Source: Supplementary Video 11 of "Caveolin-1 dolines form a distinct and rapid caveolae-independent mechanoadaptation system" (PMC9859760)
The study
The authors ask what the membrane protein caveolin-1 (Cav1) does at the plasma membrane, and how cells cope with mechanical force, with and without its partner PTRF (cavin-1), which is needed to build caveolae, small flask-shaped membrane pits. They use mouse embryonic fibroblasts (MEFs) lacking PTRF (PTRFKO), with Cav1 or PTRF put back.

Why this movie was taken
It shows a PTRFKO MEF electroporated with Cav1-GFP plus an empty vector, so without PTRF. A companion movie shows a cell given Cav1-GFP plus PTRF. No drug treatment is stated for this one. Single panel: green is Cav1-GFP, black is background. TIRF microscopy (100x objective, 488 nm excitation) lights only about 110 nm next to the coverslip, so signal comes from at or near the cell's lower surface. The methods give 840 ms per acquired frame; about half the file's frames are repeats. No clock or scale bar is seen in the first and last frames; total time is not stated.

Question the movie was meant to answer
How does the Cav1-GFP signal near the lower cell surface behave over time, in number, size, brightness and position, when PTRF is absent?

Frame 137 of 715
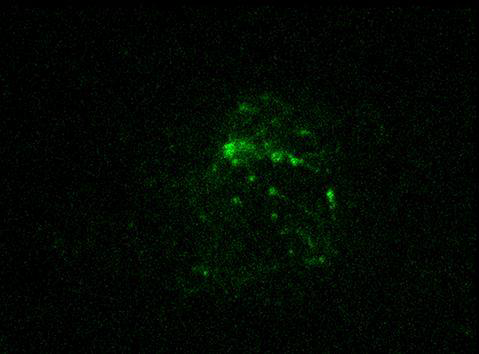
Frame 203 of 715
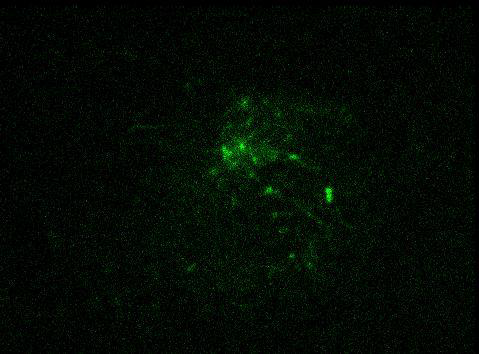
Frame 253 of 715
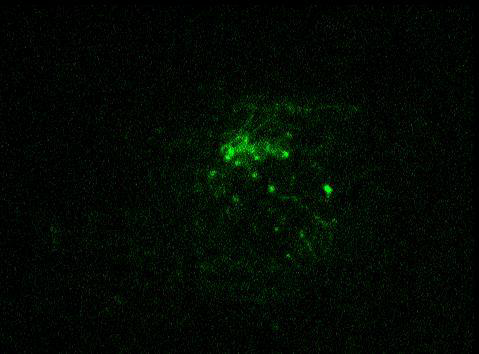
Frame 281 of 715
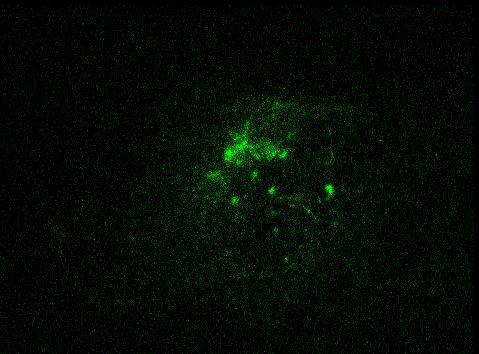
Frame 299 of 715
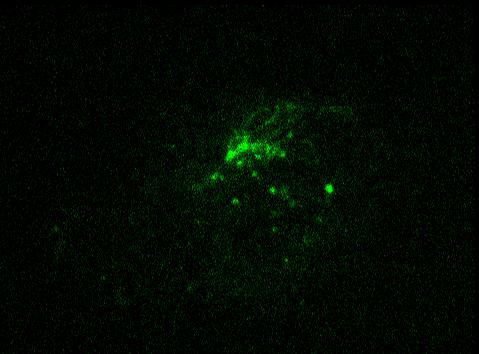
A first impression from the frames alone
The running punctum stops where two separately seen lines cross. Seen: in frame 103 a faint thin line continues the side strand both above and below it. Pieces on about the same line reappear above the rod (frame 281) and below it (frame 572). The punctum that runs across the dark area (about frames 537-555) stops close to the point where its straight path meets this older line, which is also the former corner joining arc and side strand. Established: motor-driven cargo often pauses at microtubule crossings. Inference: the stop may be at a track intersection or a persistent docking site beside the rod rather than capture by the rod. Together with the bead that follows on the same path, this suggests a track layout that outlasts the Cav1 membrane drawn along it.

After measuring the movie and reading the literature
One caveolin spot stops at an old corner
In one mouse cell lacking cavin-1, a single caveolin-1 spot ran straight across the cell, reached the place where an earlier caveolin line had its corner, and then seemed to turn and linger there, but whether it met a crossing of cell tracks was not and could not be tested in this movie.

First, what is missing. The claim needs labelled microtubules, actin or vimentin, a drug that removes microtubules, and many runs. None can be had from this movie. The test that could be run, whether later lines fall on earlier ones more than random placements do, gave no clear support after correction.

The run is real. A punctum waits at (256,172), covers about 63 px in nine kept frames and reaches (320,169) by frame 555. Earlier, a bright Cav1 arc and a side strand met at a corner near (317-323, 164-172). Arrival and corner agree within about 3-5 px, with a rod drift of about 5 px between.

It does not simply stop. It elongates, a tail appears above it, and its centre climbs about 8 px, away from the rod. It then shifts 1.9 px along one direction against 0.7 px across. This looks like a turn onto a second line, and speaks against capture by the rod.

The rest is weak. This is 1 of 2 beads on the path, in 1 cell; the other parked about 15 px short. The upper line seen in frames 285-301 is not significant once 32 windows are considered (p=0.20, or 0.11 with drift). The line below the rod is significant only without drift (p=0.006, against 0.19 with it). Most of the path, 16 of 21 points, lies near some early line, so nearness alone means little. The first half of the run follows no old line, and the last part overlies the old arc, so 'two separate lines' is partly one corner. The right-hand track had no clear earlier line. A wider reuse test found no excess. In Video 12, with PTRF, 0 of 1 comparable threads had an earlier line beneath it; Videos 13 and 14 were not testable.

I still favour a carrier switching to, or being held at, a second track (0.45, inference). A chance pause and fusion with an unseen Cav1 tubule are live rivals. That the track is a microtubule, and that a layout outlasts its membrane, are untested.

The source paper does not discuss this in the parts read: Fig. 7 shows growth and splitting only, and two supplements had no readable text. Nearest known: Cav1 vesicles that run along actin and then dwell, and endolysosomes that pause or switch at microtubule intersections. What is left as new is one turn at one old corner.

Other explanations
(1) Membrane continuity, about 0.2: a Cav1 tubule too faint or too deep for TIRF stayed along the line and the punctum fused with it. For: dimming to z 23 with elongation at frame 557. Against: no line signal in frames 331-530, which does not exclude a tubule outside the 110 nm field.
(2) Two objects, about 0.1: a second bead came down the upper line. For: two peaks at frame 557. Against: little signal above the corner before frame 555.
(3) Ordinary pause near an old line by chance, about 0.25: 16 of 21 points along the path are near some early line; the general reuse test showed no excess (0.66 against 0.68).
(4) Capture by the rod: disfavoured, since the spot moved away from the rod, which stays about 20 px below.

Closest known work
Nearest opened: PMC8800513. Cav1-mEGFP vesicles in U2OS cells 'go and dwell': one travels about 4 micrometres along F-actin in 12 s, then stops suddenly. Same: fast run then dwelling. Differs: actin labelled, other cell type. Left as new: only the turn at the corner of an earlier Cav1 line in a cell without cavin-1, seen once.
PMC5482975 (opened): endolysosomes pass, pause, switch or reverse at microtubule intersections. Same: pause and switch; differs: other cargo, labelled tracks.
PMC7650580 (opened): most Cav1 vesicles lie between or at intersections of vimentin filaments, which restrain them.
PMC3531403 and PMC3423385: abstracts only.

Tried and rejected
General ridge-reuse test: uninformative, early ridges filled 71% of the area and hits did not exceed shifted maps. First run linker: full of false links; a stricter one gave 4 runs against 1 shuffled in the main movie and no excess elsewhere. Single-window p values for the upper line: did not survive correction over 32 windows. Whole-run reuse: rejected. Frame 281 as an example of the line: rejected.

